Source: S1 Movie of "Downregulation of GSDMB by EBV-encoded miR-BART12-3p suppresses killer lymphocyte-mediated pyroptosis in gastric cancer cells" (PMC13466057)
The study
The authors co-culture human gastric cancer cell lines, with or without EBV, with natural killer (NK) cells or CD8+ T cells, and test whether the virus changes how the cancer cells respond to these lymphocytes.

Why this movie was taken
It shows the EBV-negative line, AGS, with no stated transfection; S2 Movie is the EBV-positive counterpart. AGS cells were pre-stained with calcein AM (green, a dye held inside cells with intact membranes). The unstained grey cells are NK-92MI cells, a human NK line, added at four per cancer cell. Labels and arrows mark an AGS cell and an NK cell. Single panel, green fluorescence over transmitted light. The printed clock runs from about 0 to 1 h 20 min. The methods state one image every 5 min, but the file seems to hold more distinct frames than that gives, so the interval is unsure. Scale bar 25 µm.

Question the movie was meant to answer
What happens to the shape and green signal of AGS cells during co-culture with NK cells, and when?

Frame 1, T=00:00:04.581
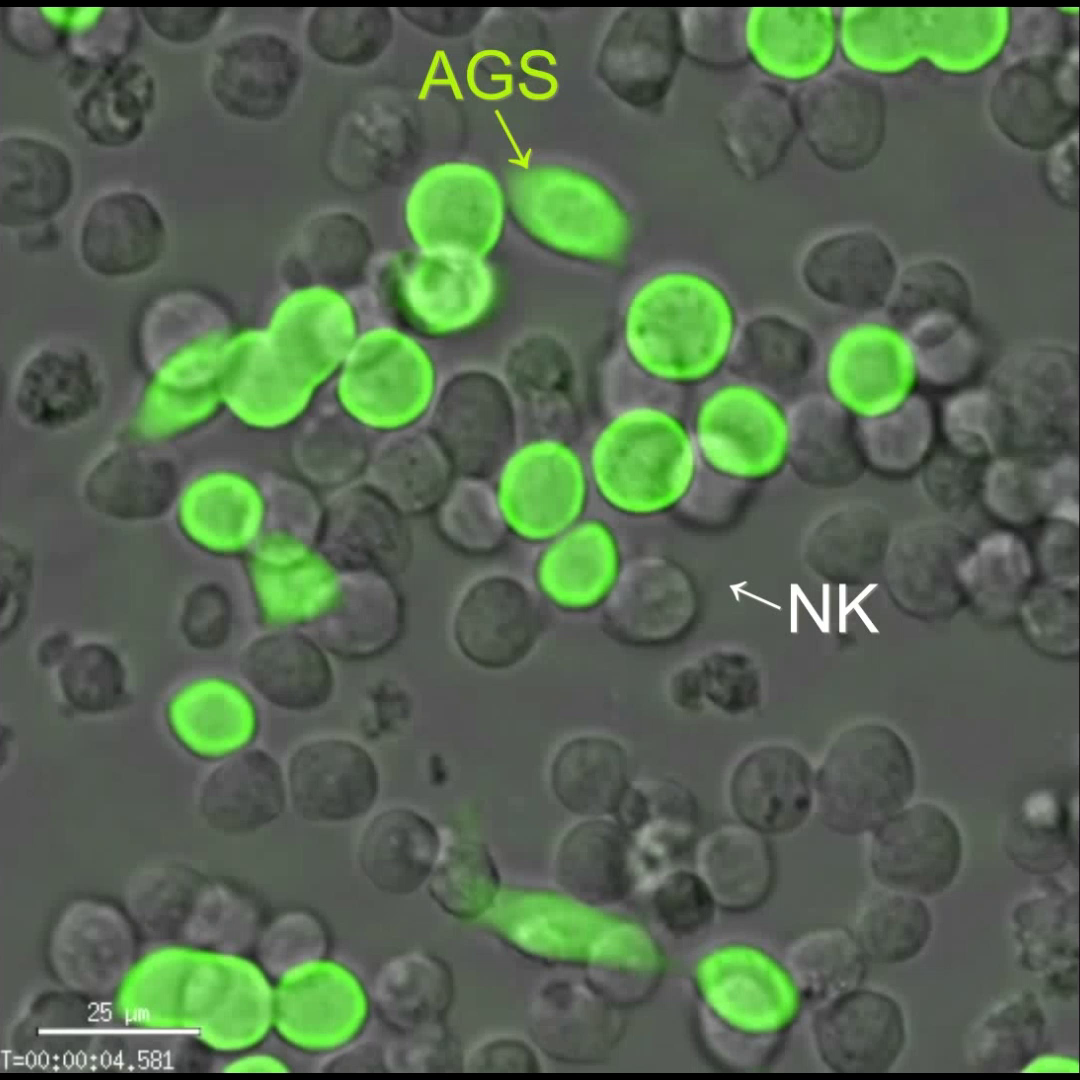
AGS cells, a human gastric adenocarcinoma line, share this dish with NK-92MI cells, NK-derived killers that make their own IL-2. In other work, an NK cell binds its target, weighs activating signals such as NKG2D against inhibitory ones, and, if activation wins, secretes perforin and granzymes into the contact. Granzymes drive apoptosis, with shrinkage and blebbing, while heavy perforin damage can lyse the cell. Esterases inside the AGS cells have converted calcein AM to trapped calcein, so sudden dimming would report a breached membrane, whereas a blebbing cell could stay bright until its membrane fails. The experiment asks how quickly these virus-free targets succumb.

At this first time point, most AGS cells hold their calcein and have smooth outlines, so their membranes are largely intact. Many are round, probably because they are loosely attached or not yet spread; a few are spindle-shaped, and their weaker signal may simply reflect thinner cell bodies. Unstained NK cells already touch many of them, but contact alone does not show that killing has begun. One AGS cell in the upper cluster has an uneven, ragged edge, which could mean early injury or an overlapping neighbour. Scattered dark, granular unstained bodies are probably cells that died earlier, of uncertain type.

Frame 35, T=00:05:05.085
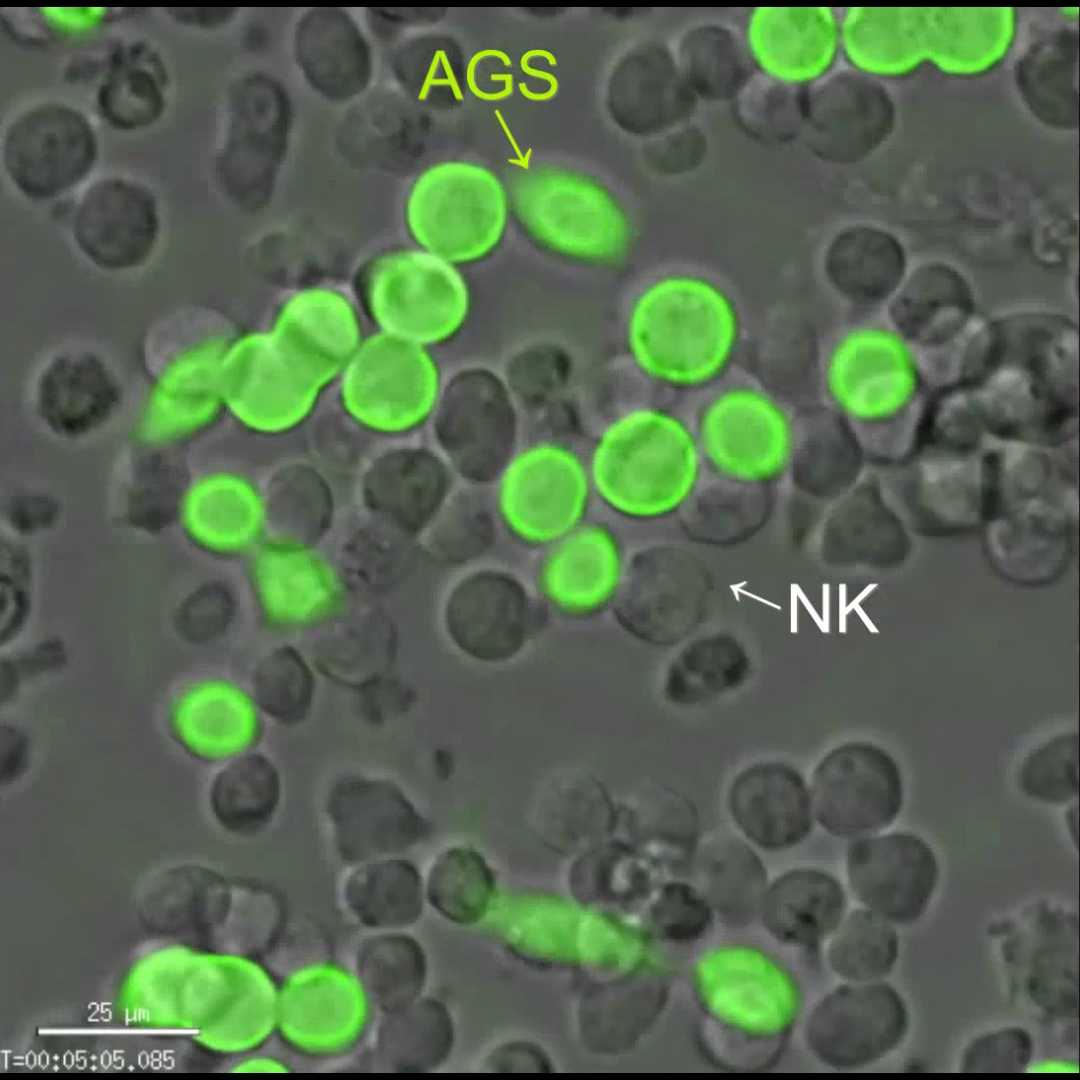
The NK cells are searching and regrouping while their targets hold. Over five minutes many unstained cells have changed position or partners, and a few have become elongated or angular, as crawling lymphocytes do, although some of the loose ones may simply have drifted. The labelled NK cell remains beside the same small AGS cell. It looks broader and fainter, which could mean it is spreading on its target or has shifted in focus.

No AGS cell shows clear blebbing or abrupt calcein loss, so no membrane has failed outright, even where NK cells touch them; because the calcein signal is saturated in the bright cells, a small leak would be hidden. In other work, low perforin doses let calcium into target cells while a small dye is still excluded (PMC3171411), so these contacts are probably at the stage of adhesion and signal-weighing, though sublethal hits or early granzyme action would not show here.

The ragged AGS cell from the first note now has a smoother outline and has shifted against a neighbouring AGS cell, still bright; its earlier edge was more likely movement, focus or overlap than injury.

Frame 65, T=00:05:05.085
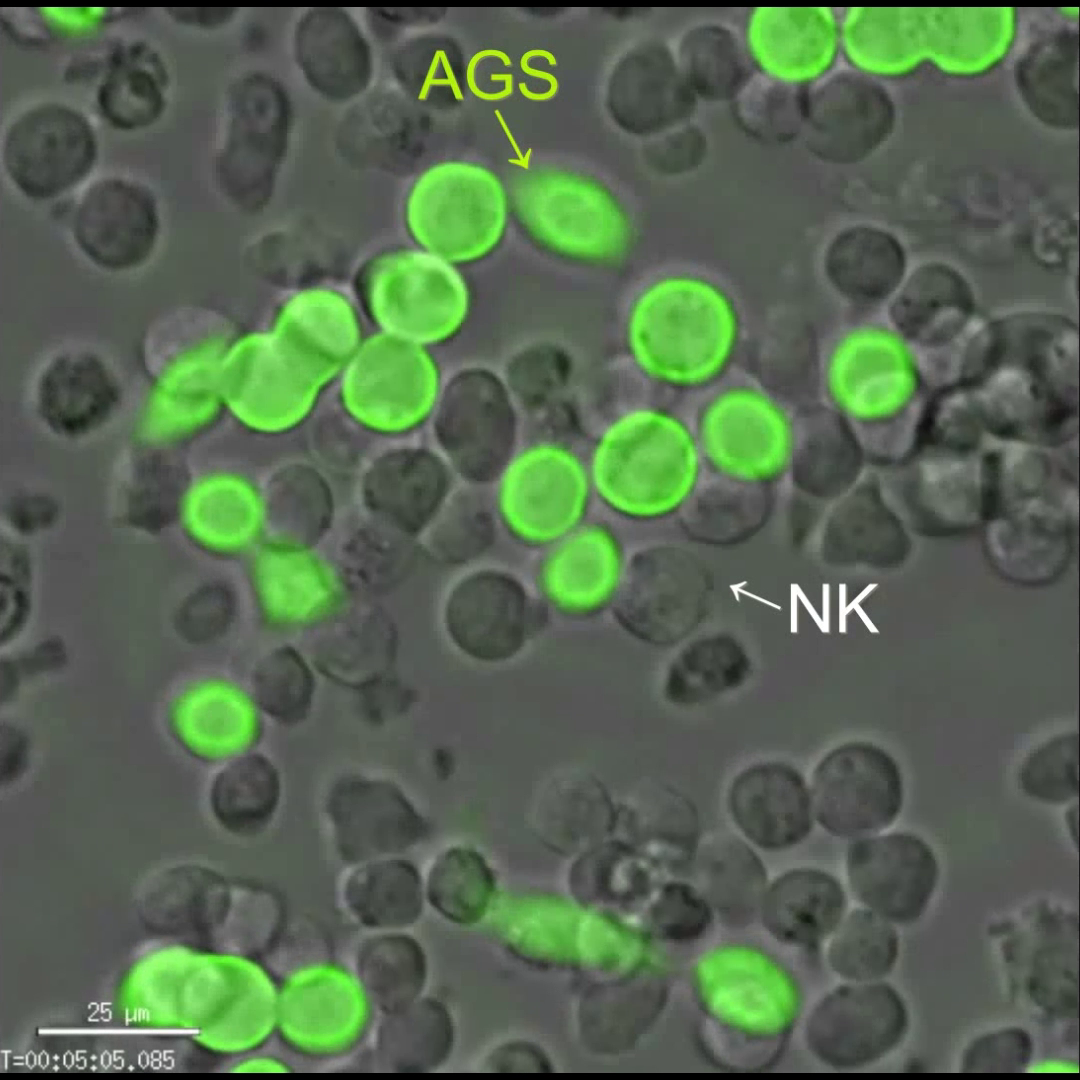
The biology has not advanced here: the clock still reads 5 min 5 s, and every AGS and NK cell keeps its position, outline and calcein level, so this is the same recorded moment held on screen. The stillness therefore says nothing about whether the NK cells have stopped crawling or whether the AGS cells are resisting attack. The AGS cells' calcein retention is the same observation as before, not longer survival.

The step from about 5 s to 5 min 5 s, followed by this hold, fits the stated 5-minute sampling. If that holds, brief steps such as an NK cell's first touch or the onset of blebbing could fall between images, and the timing of any later calcein loss could be given only to within about five minutes.

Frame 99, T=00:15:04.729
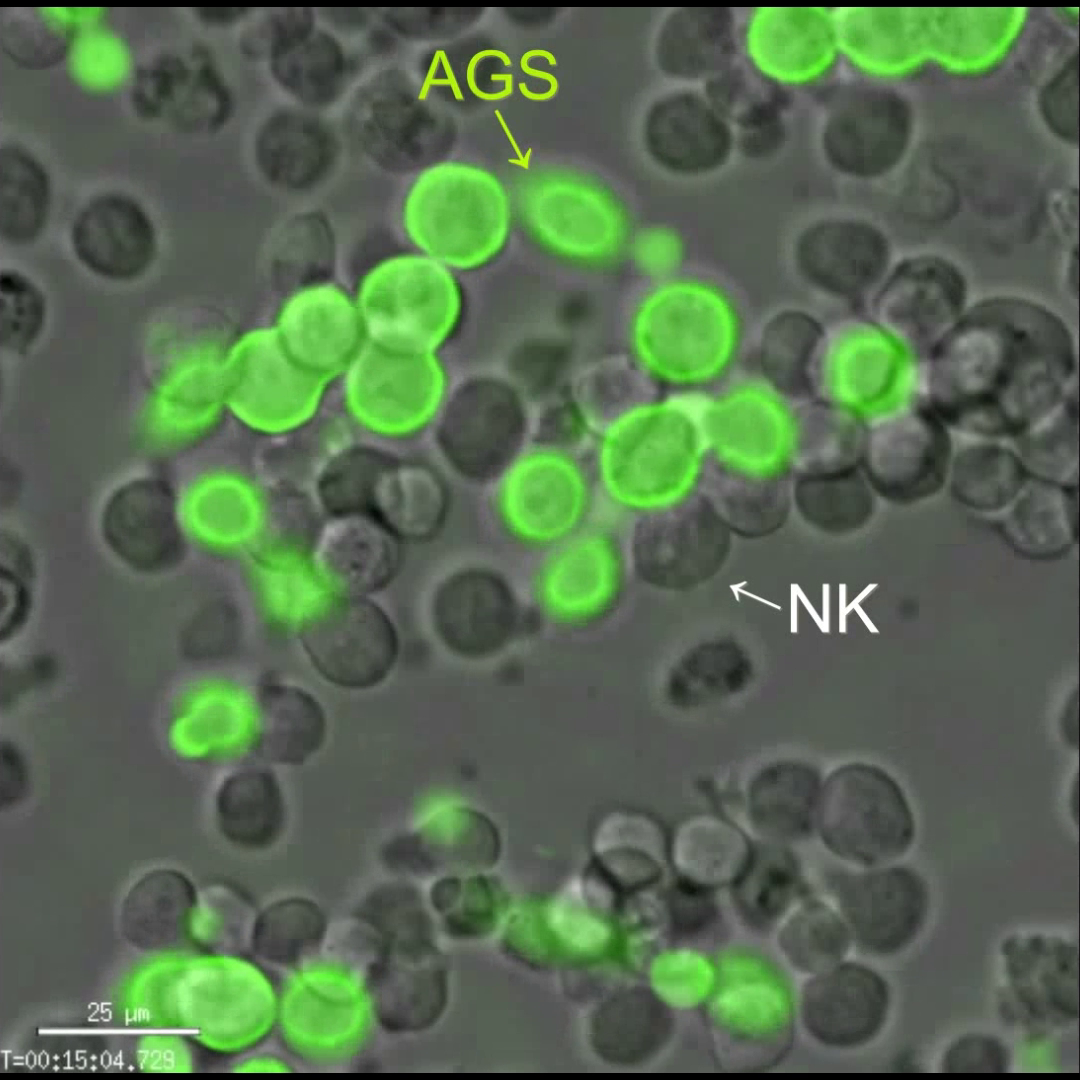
Some AGS cells have begun to bleb while keeping their calcein, so injury has probably started before membrane failure. By the 10-minute image, a small dye-filled bud had appeared near the labelled AGS cell, another on an AGS cell near the bottom, and a bulge between two neighbouring AGS cells. By 15 minutes the first had swollen into a sphere about 7 µm wide, the lone AGS cell touching an NK cell had become lobed, and an AGS cell at the upper field edge had pushed out a sphere about 9 µm wide. The elongated AGS cell near the bottom looks patchier, and a 7 µm sphere now sits where the tip of its thin process lay, so that tip has probably inflated.

Contractile actomyosin probably drives cytosol out where membrane peels from its cortex. In other work, calcium enters through perforin-damaged membrane, and caspase-cut ROCK1 sustains contraction and blebbing (PMC8087448). Rounded, loosely attached cells can also bleb without attack, and not every bud has a visible NK contact. The labelled NK cell still sits beside its target, now teardrop-shaped. Most AGS cells remain round and bright.

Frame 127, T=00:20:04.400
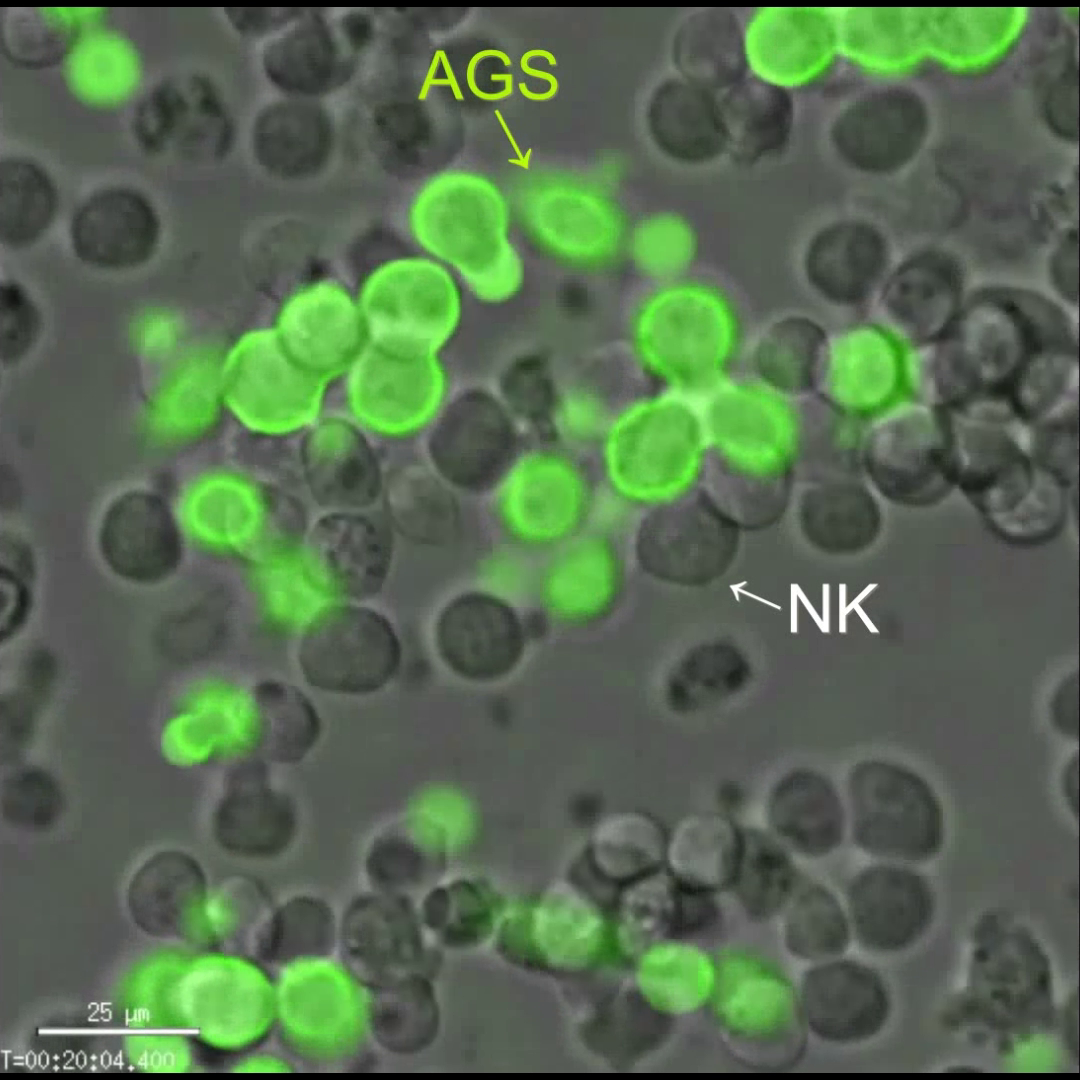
Blebbing is spreading to more AGS cells and the blebs are enlarging, yet no cell has lost its calcein abruptly, so these cells are injured but their membranes have not visibly failed. The large round cell beside the labelled AGS cell, smooth five minutes ago, has pushed out a bright bulge about 8 µm wide and its main body has narrowed, as if cytosol had moved into it. The labelled cell itself now carries a faint bud about 4 µm wide. The sphere near it has grown to about 9 µm, the lone lobed cell has extended further, and dye-filled buds lie near several other AGS cells. Two cells near the bottom are dimming gradually as their spheres grow, probably as dye spreads into the new volume, although slow leakage is possible.

In healthy cells, blebs usually retract within a minute or two as actin rebuilds the cortex. The sphere's growth across three images suggests that repair is failing, probably through sustained contraction or water entry after perforin damage, although retraction and regrowth between images is possible. The new bulge faces open medium, so blebs need not mark the NK contact. The labelled NK cell stays put, and several AGS cells remain smooth.

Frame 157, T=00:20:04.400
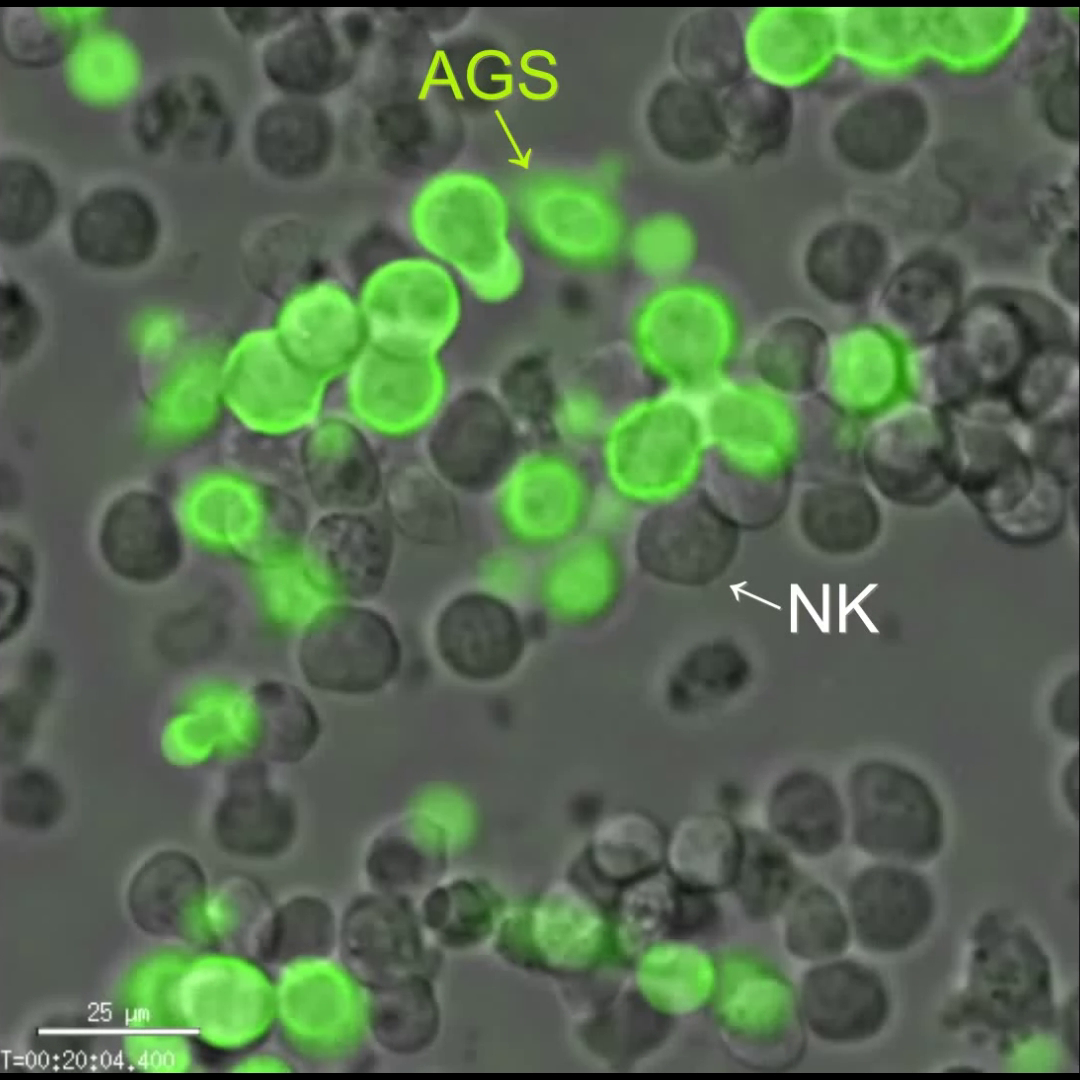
No time has passed for the cells: the clock still reads 20 min 4 s, and every AGS bleb, NK contact and calcein level is unchanged, so this is the same image held on screen. The blebs' steadiness here therefore does not show that they have failed to retract, and the AGS cells' retained calcein is not evidence of further survival.

The recorded moments so far fall about five minutes apart, which supports the stated sampling and suggests that the file's extra frames are repeats. Since a healthy bleb can expand and retract within a couple of minutes, a bulge seen at one time point, such as the one on the large round cell beside the labelled AGS cell, could still be reversible. The next recorded moment should help: persistence or growth would favour lasting injury, and sudden calcein loss would indicate membrane failure.

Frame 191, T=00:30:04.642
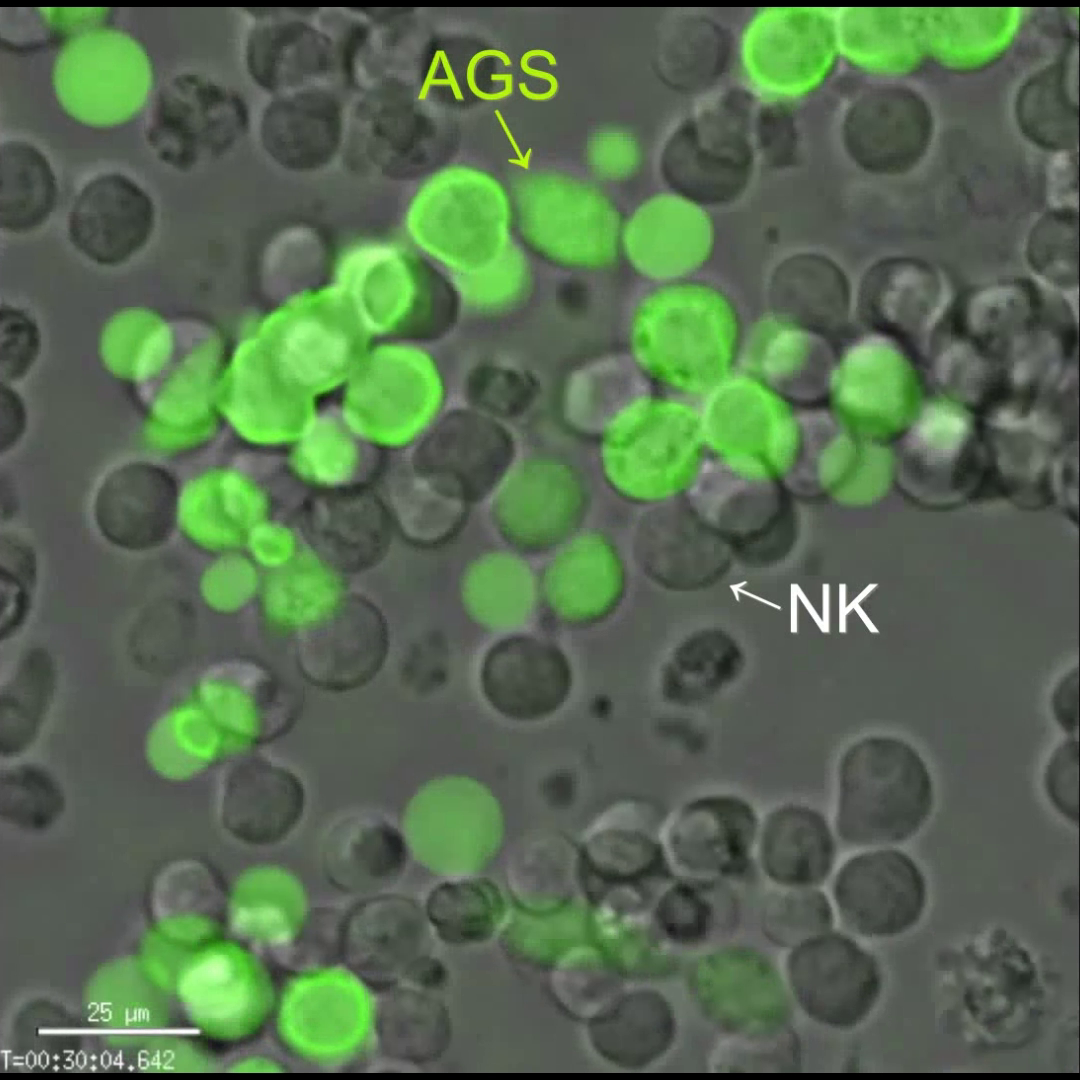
The AGS cells are moving from blebbing to ballooning, and a few now lose membrane integrity. Over ten minutes the sphere near the labelled AGS cell has widened from about 9 to 13 µm, one near the bottom from 9 to 15 µm, and the labelled cell's own bud from about 4 to 7 µm. The bulge on the large round cell beside it has also enlarged, and persistence over three recorded times argues against a healthy, retracting bleb. The balloons' even calcein suggests mostly cytosol with few organelles. Water probably follows ions through membrane pores faster than the cells can repair them. Perforin could cause this, as could gasdermin B, which granzyme A activates in other cancer cells (PMC10154425). Retained dye suggests that such pores are still few, small or short-lived.

Between 25 and 30 minutes, a central round AGS cell dims sharply as small dye-filled blebs beside it vanish, one of them against an NK cell. An oval AGS cell near the bottom loses its balloon and most of its dye in the same step while its faint body stays in place, so leakage through a ruptured membrane fits better than drift or loss of focus. Most other AGS cells still hold dye.

